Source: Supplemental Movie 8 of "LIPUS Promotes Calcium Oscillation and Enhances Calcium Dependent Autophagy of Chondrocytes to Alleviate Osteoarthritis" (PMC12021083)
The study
The authors apply LIPUS, a mechanical stimulus used as physical therapy, to cartilage cells (chondrocytes) in culture, in zebrafish larvae and in mice with osteoarthritis, and study calcium signalling, autophagy and the cartilage matrix.

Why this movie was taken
It belongs to a set of three (Movies 6 to 8) on the mechanosensitive ion channel TRPV4: LIPUS alone, TRPV4 knockdown by siRNA, and TRPV4 blocked with GSK205. From the order in the text this should be the GSK205 group, but no label in the frames seen confirms it. The cells are primary mouse chondrocytes, probably treated with IL-1β as an inflammatory model, loaded with the calcium dye Fluo-4 AM (green, brighter when calcium rises). Single panel, fluorescence microscope, one image every 0.5 s. A min:sec clock is at top left; labels at bottom right mark the phase (e.g. Before LIPUS, After LIPUS). LIPUS: 1.5 MHz, 30 mW/cm2, 20% duty cycle. Scale not given.

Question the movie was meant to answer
How does calcium in these chondrocytes behave before, during and after LIPUS when TRPV4 is interfered with?

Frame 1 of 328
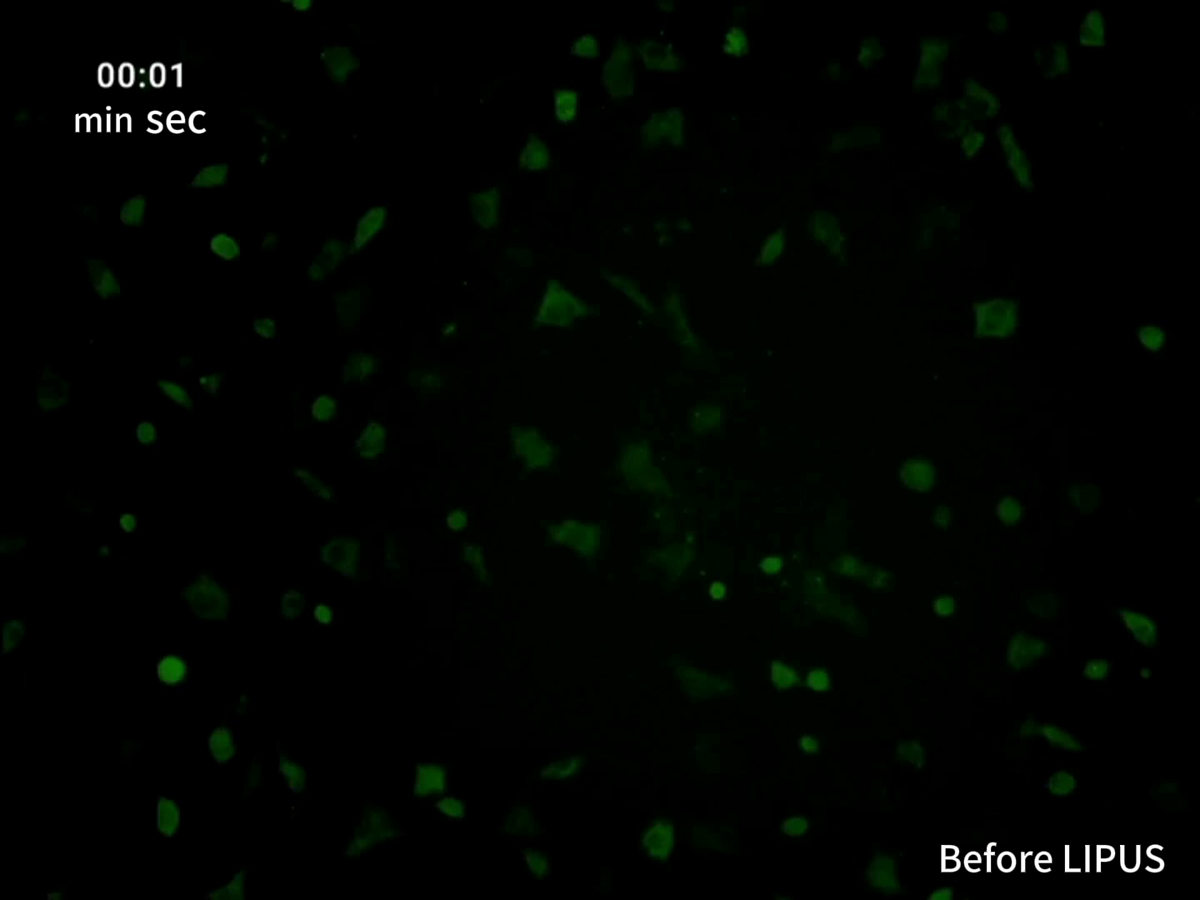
These primary mouse chondrocytes, the cells that build and maintain cartilage matrix, are resting before ultrasound, with low to moderate Fluo-4 signal in most of them. A chondrocyte keeps cytosolic calcium near 100 nM by pumping it out of the cell and into the endoplasmic reticulum, so opening even a few channels can raise it quickly. TRPV4, a calcium-permeable cation channel in the plasma membrane, is known from other work to carry much of the chondrocyte response to osmotic and moderate mechanical load. Stores can amplify that entry through IP3 receptors, and PIEZO channels or released ATP offer other routes. If this is the GSK205 group, the test is whether LIPUS can still move calcium with TRPV4 blocked; IL-1β, if present, may already have shifted the baseline.

The cells are sparse and mostly separate, so any shared response would more likely reflect the common stimulus or a diffusible signal than widespread gap-junction coupling. Spread polygonal and spindle-shaped cells are dim, while small round ones are brighter. The round cells may have higher calcium or be stressed, but Fluo-4 is not ratiometric, and their thickness and dye load could explain the difference. Each cell's change from its own baseline will therefore be the useful measure; one frame cannot show whether they are oscillating.

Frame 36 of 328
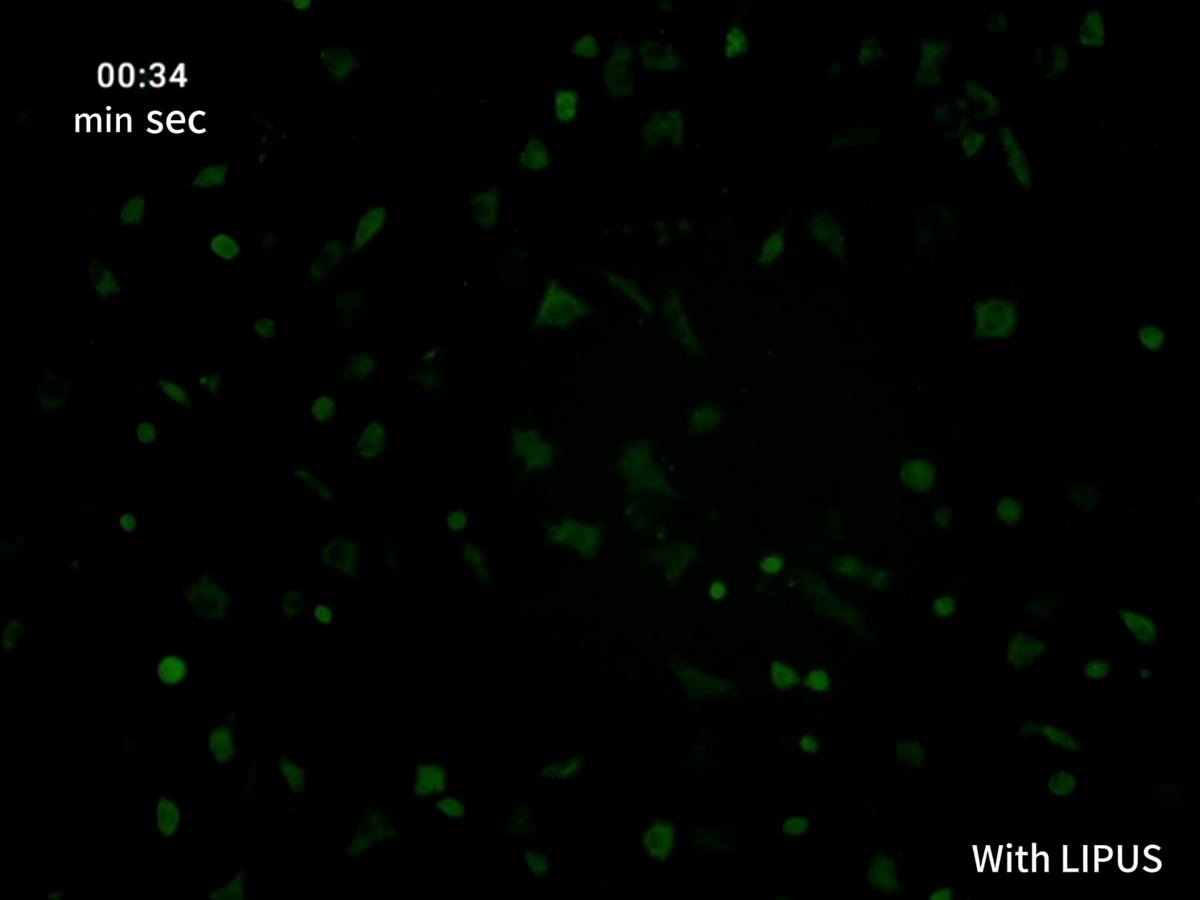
The chondrocytes show no calcium response in the rest period, and the start of LIPUS, between 29 and 30 s, does not move them. No cell flashes, no rise is shared and no wave passes between neighbours in any second of this stretch. Pumps and leak therefore appear balanced, and spontaneous oscillations are not prominent here. The faint spread cells have already lost roughly a tenth of their signal before LIPUS, while brighter cells have barely changed. This smooth fade follows initial brightness and began at rest, so it is probably an imaging drift rather than calcium clearance. The round cells stay bright and steady, which fits a stable difference in dye load, thickness or resting calcium better than an ongoing transient.

LIPUS has been on for about 5 s. Mechanically gated channels can open in milliseconds, but store release through IP3 or ATP signalling can take several to tens of seconds. The quiet start is compatible with blocked TRPV4, but equally with a response that has yet to build.

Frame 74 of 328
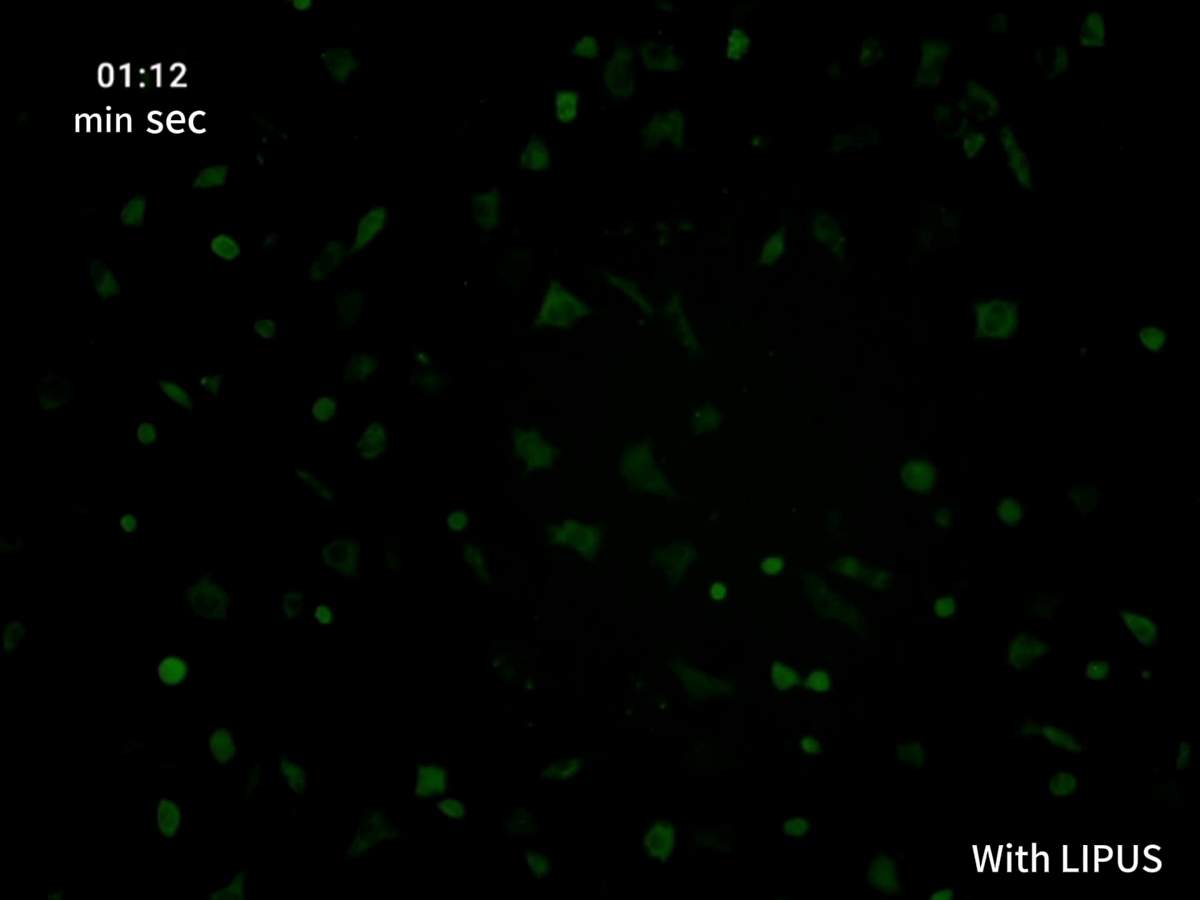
The chondrocytes still show no calcium response after about 42 s of LIPUS. No cell gives a clear rise of its own, and no flash or wave is shared between neighbours. This weakens the idea that a response was simply slow to build, because IP3-driven store release or ATP signalling would often have appeared by now, though a later rise remains possible. Two spread cells look brighter for a few seconds around 0:53 to 1:02, but bright particles drift across both at that moment, so these are probably not calcium. The faint spread cells have lost about a quarter of their signal since the start and the brighter cells only about 6%, a continuation of the fade that began at rest.

If this is the GSK205 group, TRPV4 block probably removes the entry step that would otherwise trigger store amplification. PIEZO channels and released ATP, if engaged at all, do not visibly replace it. The same silence would follow if these cells were poorly responsive or received too little acoustic force, so the LIPUS-alone movie is the necessary comparison. The cells also keep their shape and attachment and retain dye, which argues against widespread acute membrane damage.

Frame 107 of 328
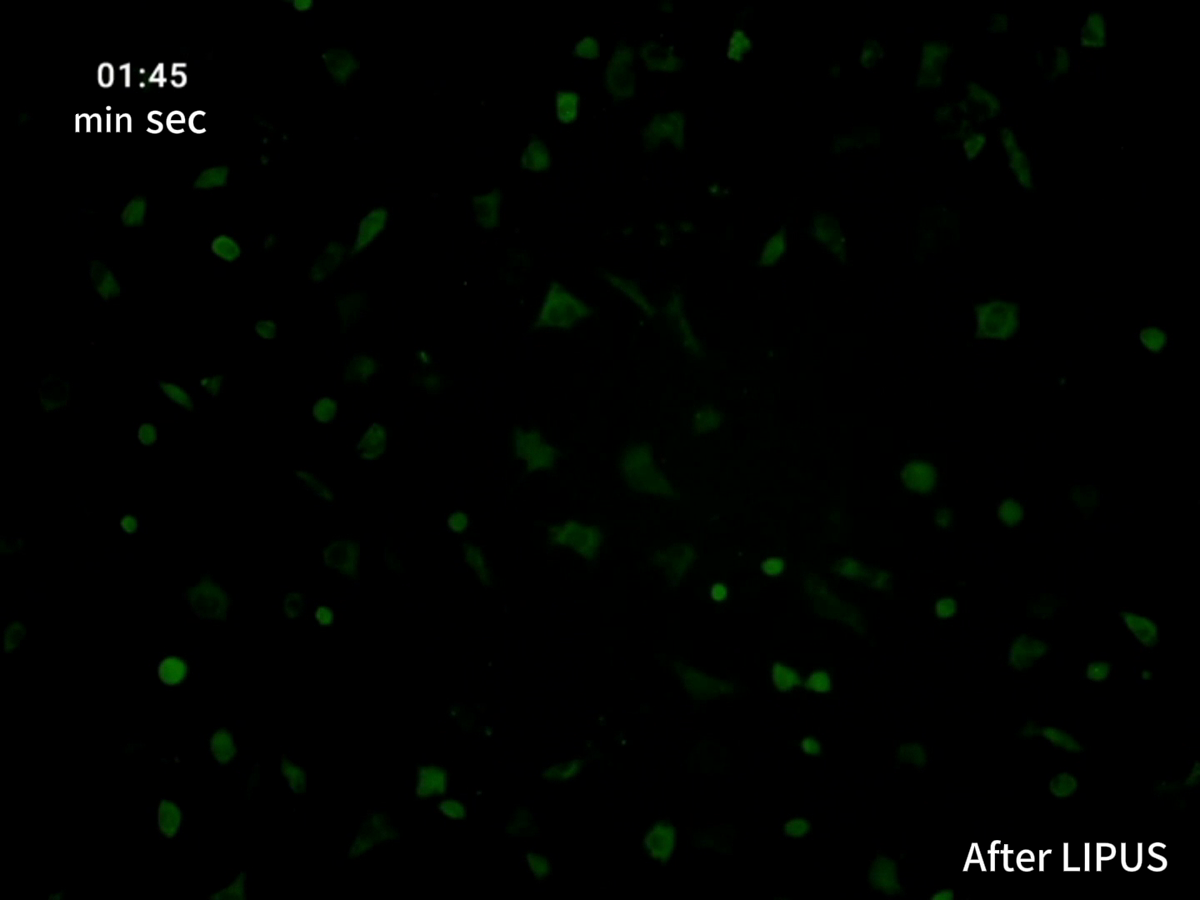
The chondrocytes complete one minute of LIPUS without a visible calcium response, and they stay quiet when it stops between 1:29 and 1:30. No cell rises or falls abruptly in the last seconds of stimulation or in the first 15 s afterwards. The faint spread cells keep dimming, by now to about 60% of their starting signal, but the fade runs smoothly through both the start and the end of LIPUS. It takes a similar absolute amount from faint and bright cells, which fits a falling background better than bleaching or a loss of calcium.

The quiet offset adds information. Had LIPUS been holding extra channels open, calcium should decline over seconds as the plasma membrane and ER pumps cleared it, but there was no raised level to clear. Nor is there a shared rebound rise on unloading. If TRPV4 is blocked by GSK205, entry during LIPUS was probably too small to outpace the pumps or recruit stores. Small near-membrane signals could escape this whole-cell view, and a delayed response remains possible.

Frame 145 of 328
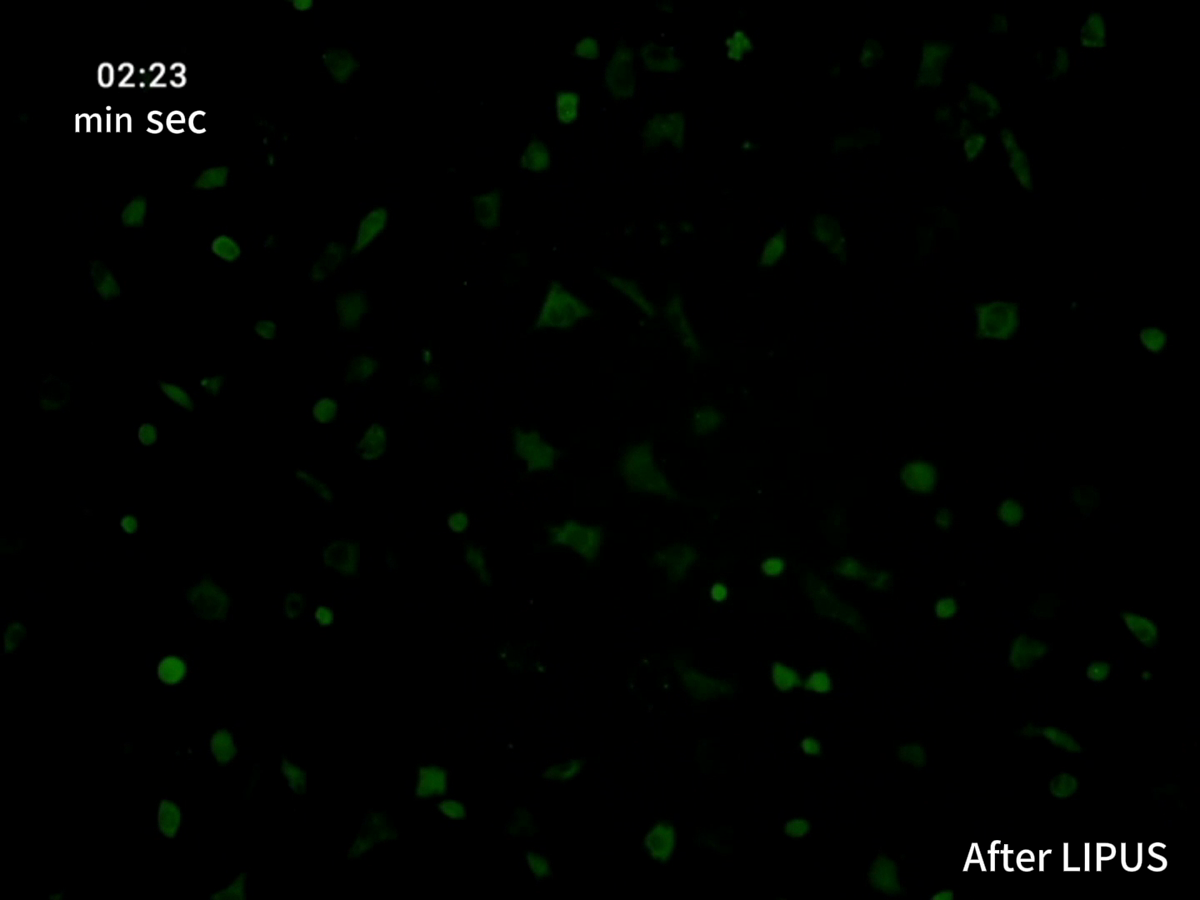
One faint spread chondrocyte, next to the elongated bright cell and the large triangular one, fires a calcium transient. Its Fluo-4 signal starts to rise at about 2:02 and reaches roughly two and a half times its preceding level by 2:21 to 2:23, over the whole cell body. Its neighbours do not follow, which argues against a focus change or a passing wave. The slow 20 s climb, starting half a minute after LIPUS ended, fits spontaneous store release or gradual entry; a single cell this late is weak evidence for a LIPUS effect.

The rest of the population shows no rise for about 53 s after LIPUS, which makes a delayed shared response less likely. If released ATP or slow IP3 signalling were recruiting stores widely, several cells would probably have brightened by now. Separately, one compact cell, already lobed at rest, keeps reshaping its lobes and pushes out a new one, perhaps through membrane blebbing, without a clear calcium rise. The silence still fits TRPV4 block, but does not show that most of these cells can respond; a TRPV4 agonist or ionophore would test that.

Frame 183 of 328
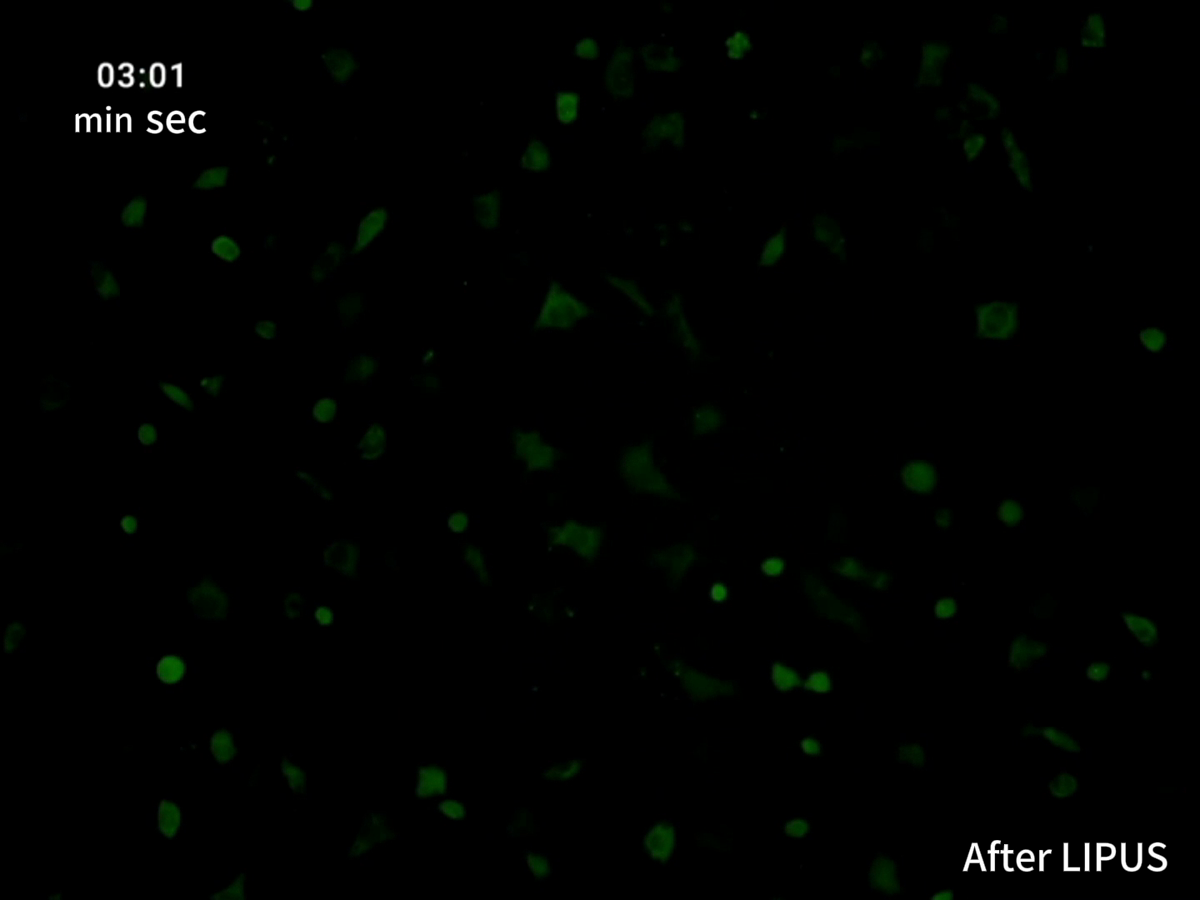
A second chondrocyte now fires: the spread cell beside the touching pair of bright cells brightens by about two thirds in only 5 s, from 2:31 to 2:36. It falls halfway back within about 10 s and is mostly recovered by 3:01. The rise coincides with a drifting bright particle meeting the tip of this cell. The particle halts there for several seconds while other particles keep drifting, so it probably touched the cell. Touch could have opened mechanically gated channels such as PIEZO, although the match in time may be chance. The lit body lies away from the particle and dims while the particle stays, so this is a change in the cell itself.

The first cell to fire, far from this one, returns most of the way to its faint baseline by about 2:42. Both decays fit ordinary clearance, with SERCA refilling the ER and plasma membrane pumps and exchangers exporting calcium. These two cells therefore retain working calcium signalling and dye that reports it. Neither event spreads, the bright pair beside the second cell stays level, and the rest of the population is quiet to about 90 s after LIPUS, so no shared delayed response has begun.

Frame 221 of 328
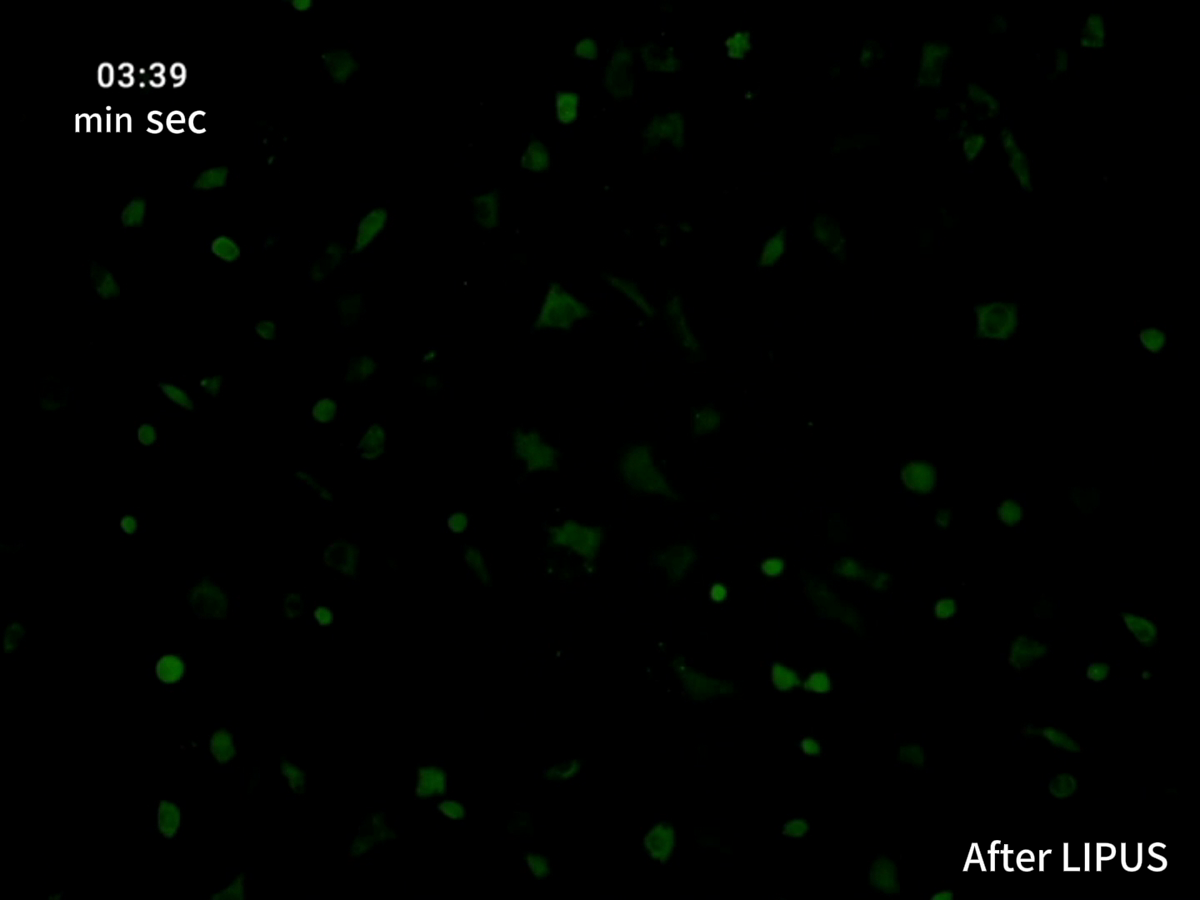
The chondrocytes remain without a new calcium transient to a little over two minutes after LIPUS, and no wave passes between neighbours. The second cell to fire completes its recovery by about 3:10, and the first stays faint. Both rises so far look like isolated events rather than cycles of an oscillation with a period under about a minute. Faint spread cells continue to fade toward background, so their level can no longer be read as calcium.

Most bright round cells keep their dye and shape, and the lobed cell holds its signal while its lobes change. This argues against widespread membrane leakage or delayed calcium overload after ultrasound. One round cell is an exception, having dimmed steadily to about half its early signal with a patchier interior; its loss began during the rest period, so LIPUS need not be the cause. If TRPV4 is blocked, the simplest guess is that LIPUS set off no signalling chain large enough to surface later as global calcium. Intrinsically unresponsive cells would look the same.

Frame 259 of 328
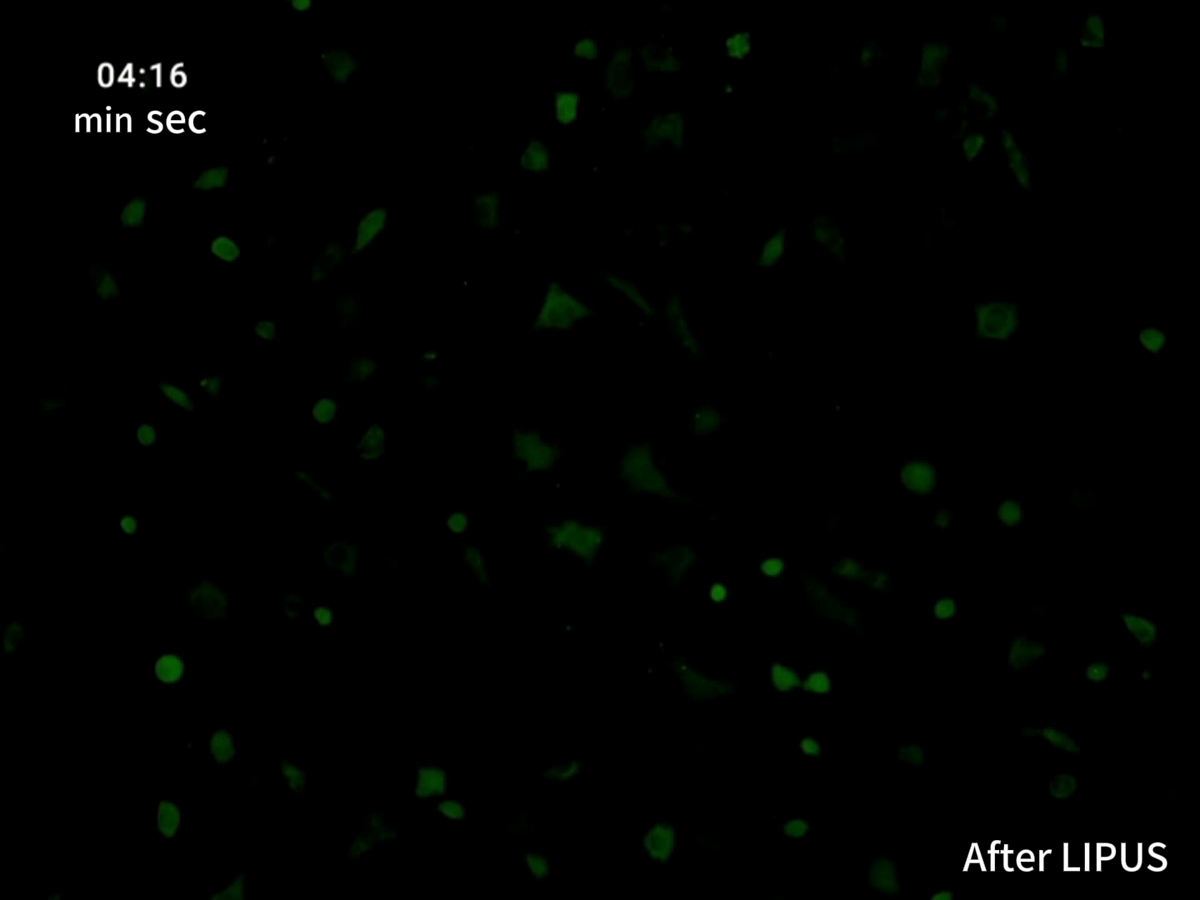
The chondrocytes add no new calcium transient, shared rise or wave to about two and three-quarter minutes after LIPUS. Neither of the two cells that fired repeats, so any cycle would have to be slower than about a minute and a half. The faint spread cells continue their gradual fade, while brighter cells hold nearly level. The large irregular spread cell near the middle of the population gains about 15% in signal, but a drifting pair of bright particles with a faint haze between them moves over it as it does. The added light is therefore at least partly from that object; a small calcium rise cannot be excluded.

This long quiet also says something about the stores. In many cells, substantial ER emptying activates STIM-Orai entry, which can keep cytosolic calcium raised for minutes; no such plateau appears across the population, so LIPUS probably did not drain the stores appreciably. If TRPV4 is blocked, pathways that need a sustained global calcium rise, possibly including calcium-dependent control of autophagy, would probably receive little drive. Local signals near the membrane remain untested.

